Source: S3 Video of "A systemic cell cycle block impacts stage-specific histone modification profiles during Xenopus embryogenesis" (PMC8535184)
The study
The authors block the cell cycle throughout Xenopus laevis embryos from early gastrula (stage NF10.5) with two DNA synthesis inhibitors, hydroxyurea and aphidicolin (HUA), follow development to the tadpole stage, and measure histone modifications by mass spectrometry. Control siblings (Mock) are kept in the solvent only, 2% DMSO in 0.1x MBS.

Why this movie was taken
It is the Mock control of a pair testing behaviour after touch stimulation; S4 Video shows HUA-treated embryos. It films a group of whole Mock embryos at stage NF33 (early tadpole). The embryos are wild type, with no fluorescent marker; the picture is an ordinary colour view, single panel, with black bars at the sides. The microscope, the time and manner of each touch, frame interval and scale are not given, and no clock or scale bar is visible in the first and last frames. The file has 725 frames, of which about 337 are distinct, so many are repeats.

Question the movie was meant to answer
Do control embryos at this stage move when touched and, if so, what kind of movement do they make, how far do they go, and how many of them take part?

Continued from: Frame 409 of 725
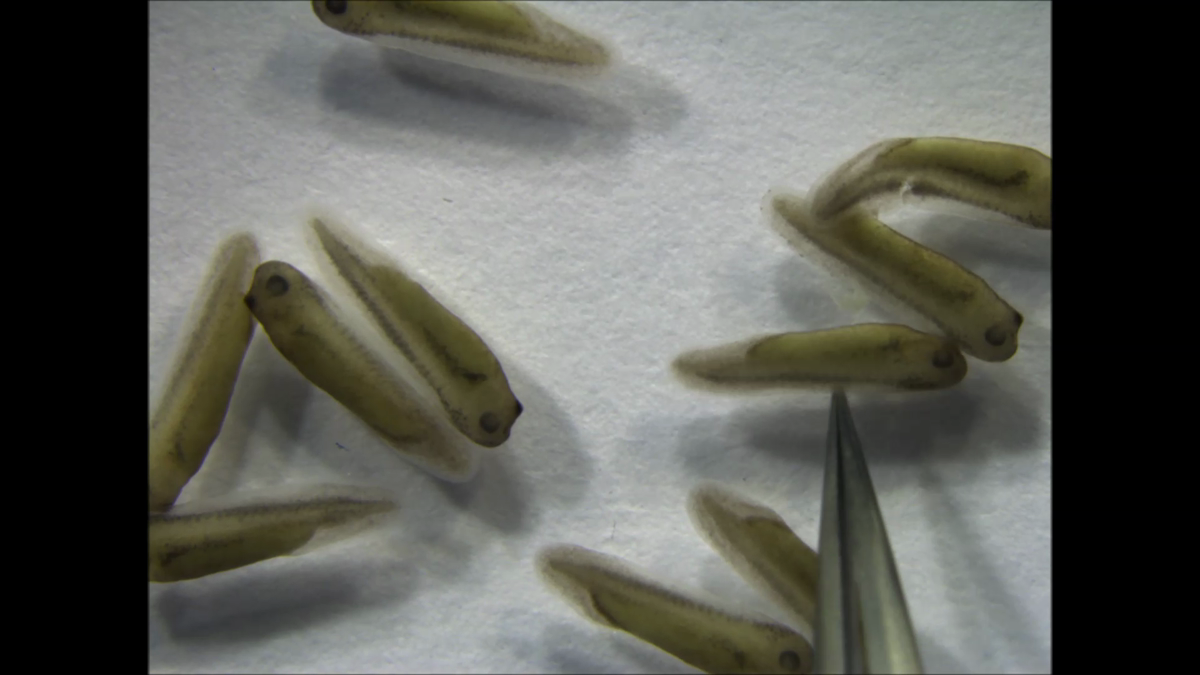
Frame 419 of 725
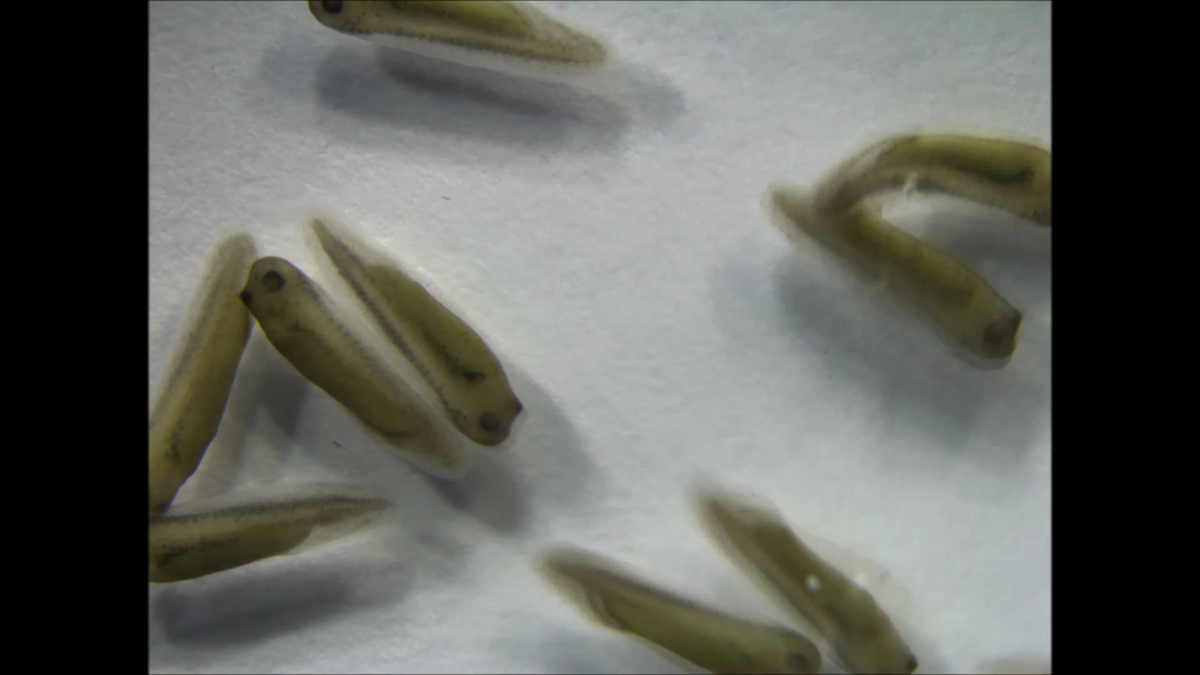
The horizontal embryo's touch circuit has now fired, and the animal escapes by swimming. Within two frames of still lying straight, its body folds around the tip, head swung back toward the forceps. Two frames later the head and trunk are straight and advancing, with the sharp bend now near the tail. That tailward shift fits myotomes contracting in sequence from head to tail, probably after Rohon-Beard endings in the trunk skin were excited. Two frames after that, still on the same heading, the whole body is a C open to the opposite side. The contracting side has therefore probably switched, as alternating swimming requires, unless the animal rolled in between; it must have rolled upright at the start, so which side led is unclear.

It passes alongside the forceps, against the direction of their push, reaching the lower edge with its tail curved and leaving view within about ten frames. This makes active propulsion much likelier than displacement; the slight head shift noted earlier may have been the response starting.

Its close neighbour stays put, so excitation remains confined to the touched animal. Nine embryos remain; the lower-right one's altered outline is probably refraction as the forceps leave the water.

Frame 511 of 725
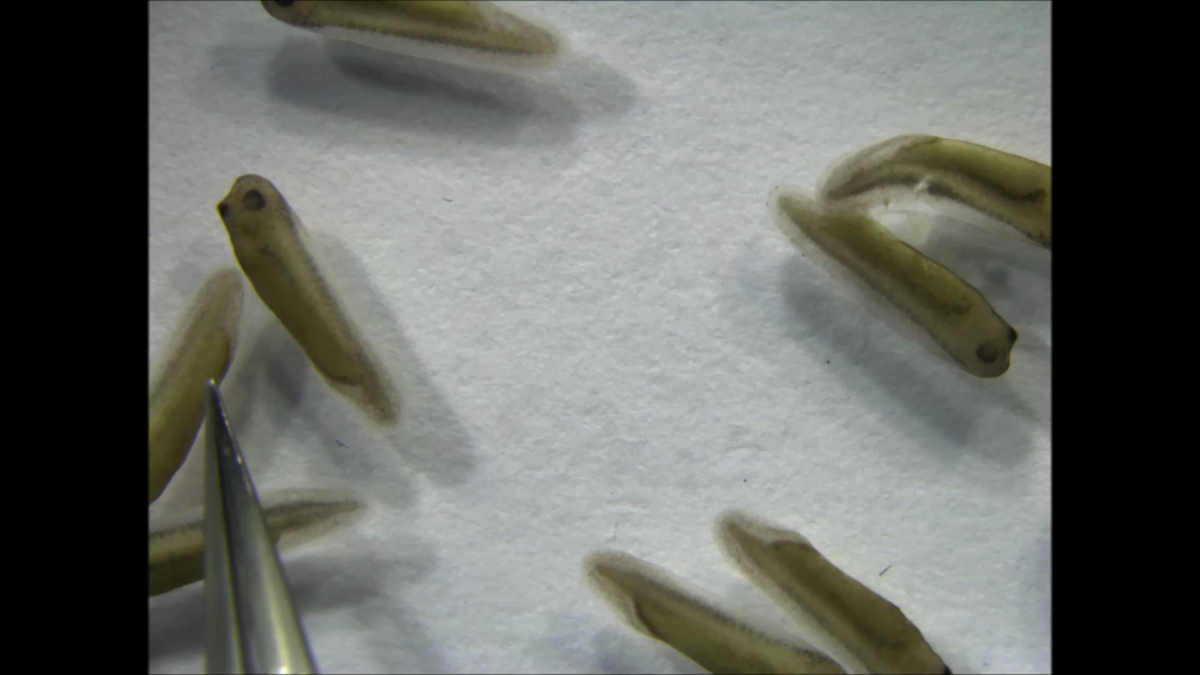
The touch circuit has fired in another embryo, the one in the left-central pair with its head toward the lower right. It lay straight while the tip rested just behind its eye. Then within two frames it was lifted off its line and balled up, and two frames later its head and trunk had dived across its neighbour with the tail curled tightly behind. The tail then smeared as it swam headward over the lower-left embryo and out of the field, about ten frames after lying still. A tight flexion followed by a swimming stroke is the same sequence seen after trunk touches. Touch at the head-trunk boundary could have excited trigeminal or anterior Rohon-Beard endings. This is the animal that bent briefly early on and then settled, so its circuit can drive full escape.

Its neighbour pivoted but stayed straight as the fleeing animal brushed across it. Earlier, a blurred swimmer had entered from the lower edge, lingered at that neighbour's tail, then swum off over another embryo to the lower-right corner, rousing neither; a passing body is not always an adequate stimulus. It may be the horizontal embryo looping back, which would mean its rhythm was still running.

Eight embryos remain. Several have slid slightly without bending, as stirred water would move them. The forceps now lie against the left-edge embryo's flank, with no contraction yet.

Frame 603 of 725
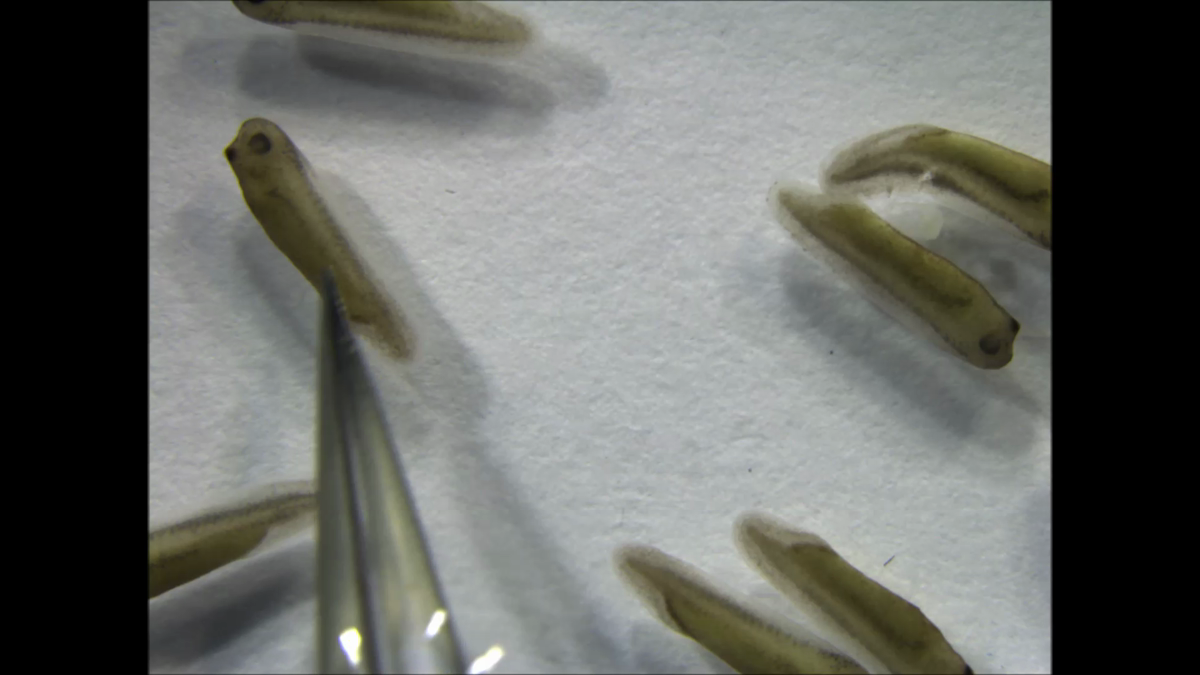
The touch circuit has probably fired in the left-edge embryo, which has now left the field. It stayed straight while the forceps rested against its flank, and later while the tip lay over its tail. The trunk and tail then shifted away from the tip and blurred, and two frames later the animal was gone. So abrupt a departure after a long still phase means swimming rather than drift, probably headward since its head already lay beyond the field edge, but its bends lay out of view. The delay may mean that the early contact was too light or missed the skin, and that a firmer touch on the tail excited Rohon-Beard endings there. A slower decision could add to it: in slightly older tadpoles, excitation of hindbrain reticulospinal neurons builds up to threshold for up to about a second after a brief touch (PMC6292811), but the frame timing here is too uncertain to tell.

Seven embryos remain. The tip now overlies the rear trunk of the departed animal's neighbour, which has slid headward and slightly sideways while staying straight, so its myotomes show no contraction yet; stirred water and a push can explain this. The lower-left embryo stays nearly straight beneath the forceps' shaft, which may lie above its skin.

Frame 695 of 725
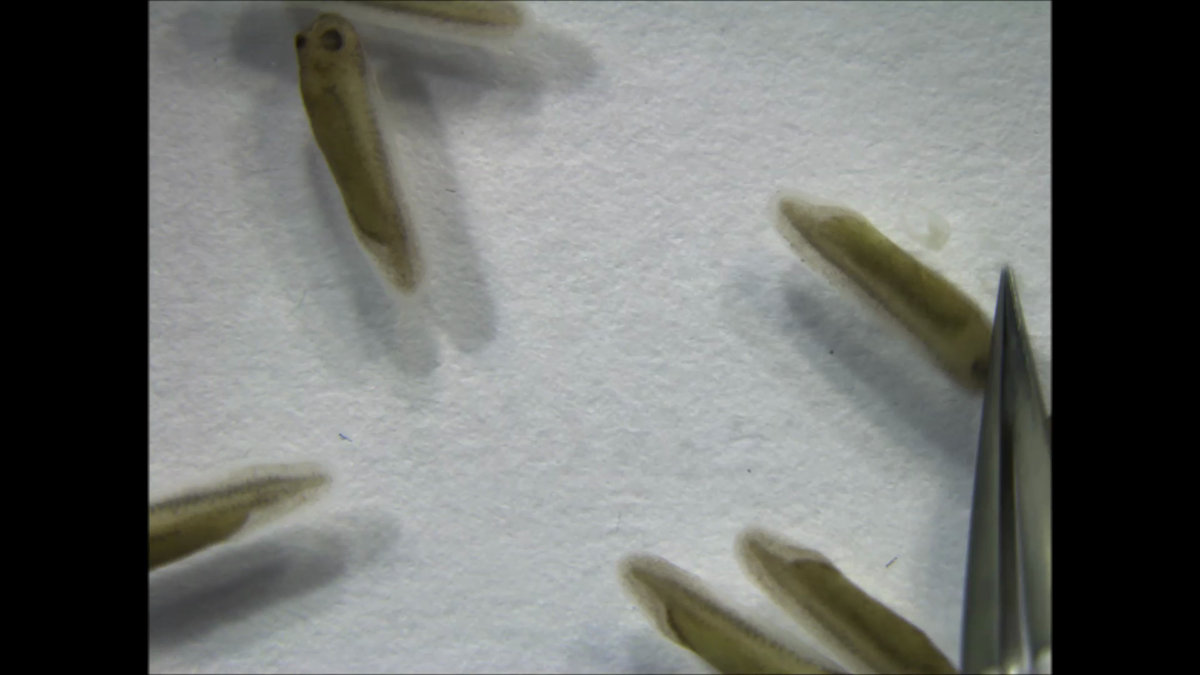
The touch circuit has fired in the right-edge embryo, which has now left the field. It stayed still with its tail curved as the forceps tip came to its trunk. Its rear body then blurred within two frames, the tail smeared into two lobes, and two frames later only a trace of the tail was slipping past the field edge, headward. The smear suggests rapid tail strokes by the myotomes, and so abrupt an exit fits active swimming, though no full left-right cycle is resolved. This is the animal that arched and stopped earlier, and it lay in the same place ever since, so its circuit recovered after the first bout and could be driven again.

The upper-left embryo instead slid headward and turned while the forceps moved along its belly side, stayed straight, and stopped once they withdrew. That fits pushing or stirred water, with Rohon-Beard endings too weakly stimulated to start swimming. Six embryos remain of those first in view. The departed animal's neighbour has turned slightly with the forceps now at its head, but shows no clear contraction.

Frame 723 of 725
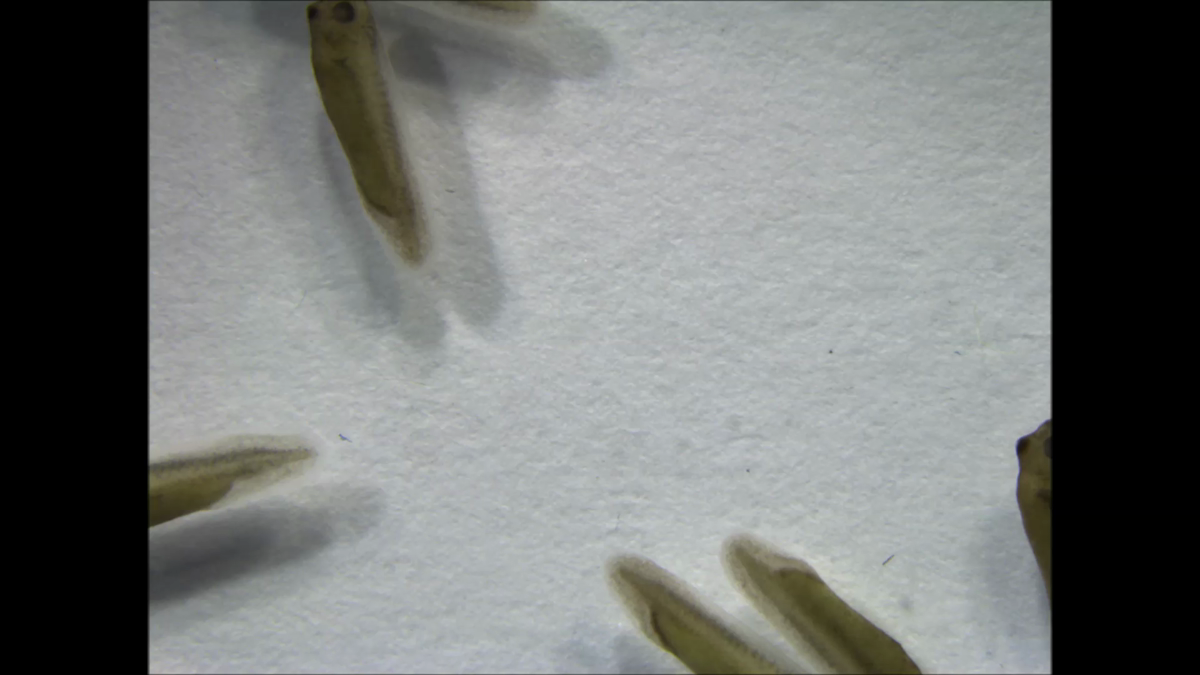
The touched embryo's escape circuit has fired, and it swims away. Two frames after lying straight with the forceps at its head it is blurred and lifting; in two more it has turned right round, head toward the upper field. It then bends into a C and next into an S, far from its shadow, so it has risen off the floor, and the front of the S crosses the upper edge within about eight frames of rest. The change from one bend to two opposed ones fits a swimming wave. Contact at the head points to trigeminal endings, though anterior Rohon-Beard endings are possible.

A second swimmer enters from the lower edge beside the forceps while the first is still in view. Its gently S-curved body, then a tail smeared into a fan, fits rapid alternating myotome contractions as it exits at the upper right. The forceps may have roused it out of view, or it may be an earlier escapee still swimming. It crosses a lower embryo without rousing it.

Six embryos are in view at the end, straight and drifting slightly. Five were there from the start; the one at the right edge has slid in slowly, without bending, from just outside, where its shadow already lay at the edge for much of the preceding interval. It is probably an earlier escapee that had come to rest.

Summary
In young Xenopus tadpoles, skin sensory neurons (Rohon-Beard in the trunk, trigeminal in the head) are known to drive hindbrain and spinal circuits that contract the myotomes alternately. This movie shows that pathway's behavioural output, not its neurons. About fifteen embryos lay straight and almost still at first (frame 1). The first touched embryo left by frame 47; a neighbour that bent next left past the upper edge by about frame 55. Another hooked one way, arched the opposite way around the forceps (147 to 151), advanced about a body length (153) and stopped. The crossing embryo swam off past the upper edge (201 to 207). An embryo curled into a C and then an S before leaving (301 to 319), and another's bend shifted tailward and then reversed (411 to 417). Further touched embryos left at about 473 to 481, 559, 681 and 697 to 705, each within about ten frames. Between disturbances the rest were quiet, mostly moving as pushing or stirred water would move them. Ten departed. Five original embryos remained, plus one that slid in slowly at the right edge and was probably an escapee at rest. Real times are unknown.

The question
Yes: control embryos move when touched, and the usual response is a flexion followed by fast swimming that carries them out of view. The movie answers this clearly for the presence and kind of response: tight flexions (147, 301, 411, 473), an S-shaped body (303, 703) and opposite bends within about four frames (147 to 151; 411 to 415). The frames are too coarse for a stroke frequency, and rolling could mimic some reversals. Distance ranges from about one body length (153 to 237) to beyond the field; one swimmer, if it is a single animal, covered several body lengths by crossing the field down and back (259 to 287). The maximum is unknown. Ten of fifteen left, about eight of them after the forceps touched or came close. Others stayed, but not all were clearly touched, so no response rate follows. In the companion HUA movie, looked at only in sampled frames, at least one embryo bends strongly beside the forceps, but most are still in the field at the end. Touches are not matched between the two, so this is a contrast, not a measurement.

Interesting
First, one bout ended after about a body length, with the embryo lying across a neighbour (153 to 237). In tadpoles, head pressure is known to stop swimming through GABAergic hindbrain neurons (PMC8699619). Here the head passed over neighbours but came to rest free of them, so I doubt this explanation. Film single embryos meeting obstacles, with and without GABA-A blockers.

Second, probe proximity or apparent contact often failed before the same embryo later fled (141 to 207; 505 to 559), and passing swimmers often roused nobody. This suggests a firing threshold, with moderate confidence because contact depth is unseen; slow build-up of hindbrain excitation, known in slightly older tadpoles (PMC6292811), could add delay. Graded touches with calibrated hairs and known timing would separate the two.

Third, two embryos left without visible forceps contact (49; the upper-edge embryo at 259). In both cases another moving embryo was beside them just before, so collision is likeliest. Water movement is possible, but lateral line neuromasts were not yet visible at stage 32 and mostly visible by stage 35 (PMC8794055), so this stage is borderline. The forceps' shadow is a weaker guess, based on pineal responses to dimming at stage 37/38 (PMC9810627). Test isolated embryos with water jets or dimming alone, using high-speed video.

